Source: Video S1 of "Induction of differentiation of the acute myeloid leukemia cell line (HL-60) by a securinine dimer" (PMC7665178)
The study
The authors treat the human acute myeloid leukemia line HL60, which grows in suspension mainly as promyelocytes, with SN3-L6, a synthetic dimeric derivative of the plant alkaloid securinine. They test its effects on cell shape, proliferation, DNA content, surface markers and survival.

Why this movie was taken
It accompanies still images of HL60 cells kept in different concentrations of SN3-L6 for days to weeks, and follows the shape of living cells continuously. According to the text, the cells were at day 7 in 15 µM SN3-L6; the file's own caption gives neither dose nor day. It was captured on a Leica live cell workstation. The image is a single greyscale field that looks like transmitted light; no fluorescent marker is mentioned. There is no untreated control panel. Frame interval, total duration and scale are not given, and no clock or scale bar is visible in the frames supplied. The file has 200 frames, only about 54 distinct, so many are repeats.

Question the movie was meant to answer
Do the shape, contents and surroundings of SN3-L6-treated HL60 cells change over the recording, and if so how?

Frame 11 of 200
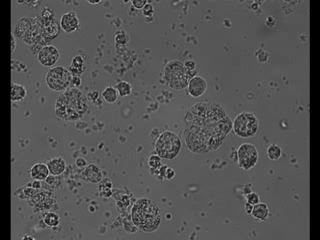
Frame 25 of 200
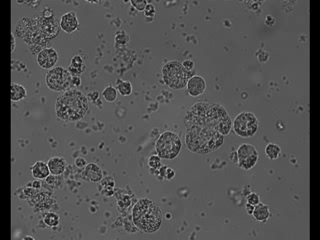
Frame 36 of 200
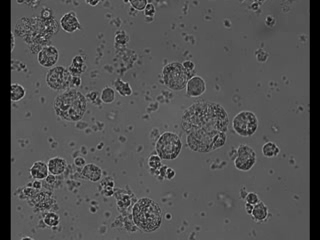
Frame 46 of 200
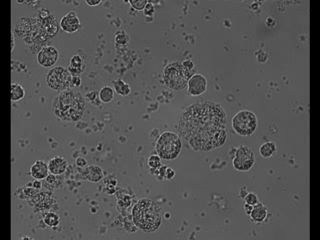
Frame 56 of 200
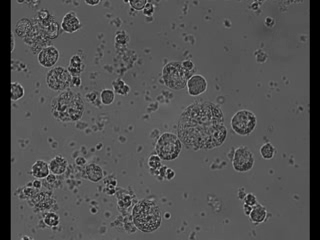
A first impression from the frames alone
One stretch of the giant's cortex notches and relaxes repeatedly, with a dark patch that comes and goes. Seen in frames: a notch or cleft forms near the same flank at 17-36, 101-123, 126-145 and 171-196, with rounded phases at about 45-95 and 151-162. No daughters separate. A furrow from a single cytokinesis attempt would not normally re-form several times. Inference: possibilities are a slow oscillation of cortical contractility at a marked site, a scar or weak region left by an earlier failed furrow, repeated furrow attempts by a multinucleate cell, or a second cell folded under or over the giant. Repetition at one site is the distinctive feature, and the movie cannot choose among these.

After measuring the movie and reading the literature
Notches slide along a giant leukemia cell's edge
In the one giant leukemia cell followed, a dent in the edge slid the same way along one side in three of three episodes, with the whole cell also turning slowly that way, instead of opening and closing at one fixed spot.

The cause of this motion is untested: there is one movie, one focal plane, one giant cell, no marker, no untreated giant and no clock. What can be tested is whether the notch sits at one site. It does not.

The file contains 40 real captures and the field is steady to 0.2 px. Unwrapped into polar coordinates, the giant shows a bright incision on its right flank that slides counter-clockwise in 3 of 3 episodes. Tracks run from -23 to +28, -12 to +31 and -12 to +13 degrees, at 3.5-4.2 degrees per capture. The first is almost still until frame 35 and the last is cut off. They are recovered with 4, 6 and 5 of six choices of cell centre. What the reader took for two notches at 101-145 is one moving notch, and 151-160 still carries it. The dark patch is not a simple companion: it lies about 30 degrees behind the notch in much of the first and late second episodes, but ahead of it at other times. A matching dent on the left is visible by eye, but tracking did not establish it.

The strongest evidence against an active travelling fold is that the whole cell turns. Excluding the right flank, it still rotates +1.10 +/- 0.16 degrees per capture, as rolling would give, and individual notch steps do not correlate with texture steps. In favour of a fold, the notch moves at 3.7, faster than the rest, and texture behind it keeps pace at 3.6. That flank texture is 1.32 +/- 0.27 faster than usual for its position; the slower texture ahead is explained by position. Notches also deepen and fade. The one usable control neighbour does not rotate this way. I favour a renewed cortical fold carried along the flank, at about even odds, with partial rolling as main rival. Abortive furrows remain possible because the treated population is polyploid, but this cell's DNA is unseen. A fixed scar is disfavoured.

The paper describes ameboid movement and granules flowing between small chambers in this movie, and its stills show notched and waisted giants. It does not report or measure recurrence, travel or rotation. The nearest paper opened, PMC2705188, shows repeated RhoA-dependent contractions in non-adherent cells without microtubules; PMC3305346 shows travelling curvature waves in unattached amoebae. What is left as new is one-way travel of successive notches in one drug-induced giant. A time-stamped z-stack with membrane and myosin markers, with and without Rho-kinase inhibition, would separate folding from rolling.

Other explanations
1. Partial rolling of a lobed cell, folds passing through the focal plane (about 0.3, raised by). For: every sector turns the same way, 1.0-2.1 deg per capture outside the right flank. Against: notch at 3.7 outpaces the rest; flank speed rises behind the notch; notches deepen and fade. Rolling about a tilted axis could also give unequal sector speeds, so one focal plane cannot exclude it.
2. Repeated abortive furrows in a polyploid cell (about 0.1). For: DNA above 8n in the paper and weaker phospho-Aurora blot. Against: the notch travels; no mitotic rounding seen. DNA of this cell untested.
3. A second cell over or under the giant (about 0.05). For: sharp-edged lobe at f130-155. Against: it merges with the giant and no separate cell emerges in 40 captures; z untested.
4. Fixed scar or weak site (0.03 or less). Against: notch position sweeps 25-51 deg. If the cell rolls, a scar could move with it, but three notches entering about 12 captures apart at about 3 deg per capture cannot be one site going round.
5. Contact with the right neighbour shapes the flank (contributory): touching at about f10-25, f80-100 and f140-180, notches fading near the upper contact edge. Cause and consequence not separated.
6. Frame or compression artefact: excluded.

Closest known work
Nearest: PMC2705188 (opened). Suspension-grown DT40 and detached NIH3T3 cells contract for hours after nocodazole, with myosin and active RhoA in the invaginations, needing RhoA, ROCK and Ect2; in mitotic NIH3T3 the contractions start at multiple random places. Same: repeated furrow-like invaginations in non-adherent cells. Left as new: one-way travel of successive notches, in a drug-induced HL60 giant; no such travel is described in the passages read.
PMC3305346 (opened in passages): non-adherent Dictyostelium have boundary-curvature waves travelling front to back, absent without myosin II. Same: shape features travel along the edge. Different: protrusion waves in migrating amoebae; material transport not measured there.
PMC9016623 (opened in passages): multinucleate Dictyostelium form several unilateral furrows, some of which regress. Different: mitotic furrows placed by asters.
PMC7665178: source paper (opened). Paluch 2005 and Pletjushkina 2001 on shape oscillation were seen only as references in a check. Travelling constrictions in lymphoblasts and circumferential waves in rounded cells are recalled from memory and were not found by search; a lead only.

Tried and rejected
Three automatic outline segmentations failed at touching cells or skipped the notch, so no outline curvature is reported; a check saved nothing and a check failed for that reason. Three control cells (right neighbour, lower big, left big) were discarded because their centres wandered or were insecure, leaving 1 usable control of 4; the discarded readings were +1.00, -1.15 and +0.69 deg per capture, so rotation of other cells is not excluded. Fixed-site oscillation rejected. Periodicity not claimed from two intervals. Two-sided waist withdrawn as a measured claim after tracking. "Convergence ahead of the notch" withdrawn after sector correction. Rim speeds at r 17-25 in a check include the notch itself; the patches in a check avoid it. Blinded hand reading not done. Notch tracks were found by a path search after I had seen the movie, with start angles chosen for; a check repeats it with free starts.

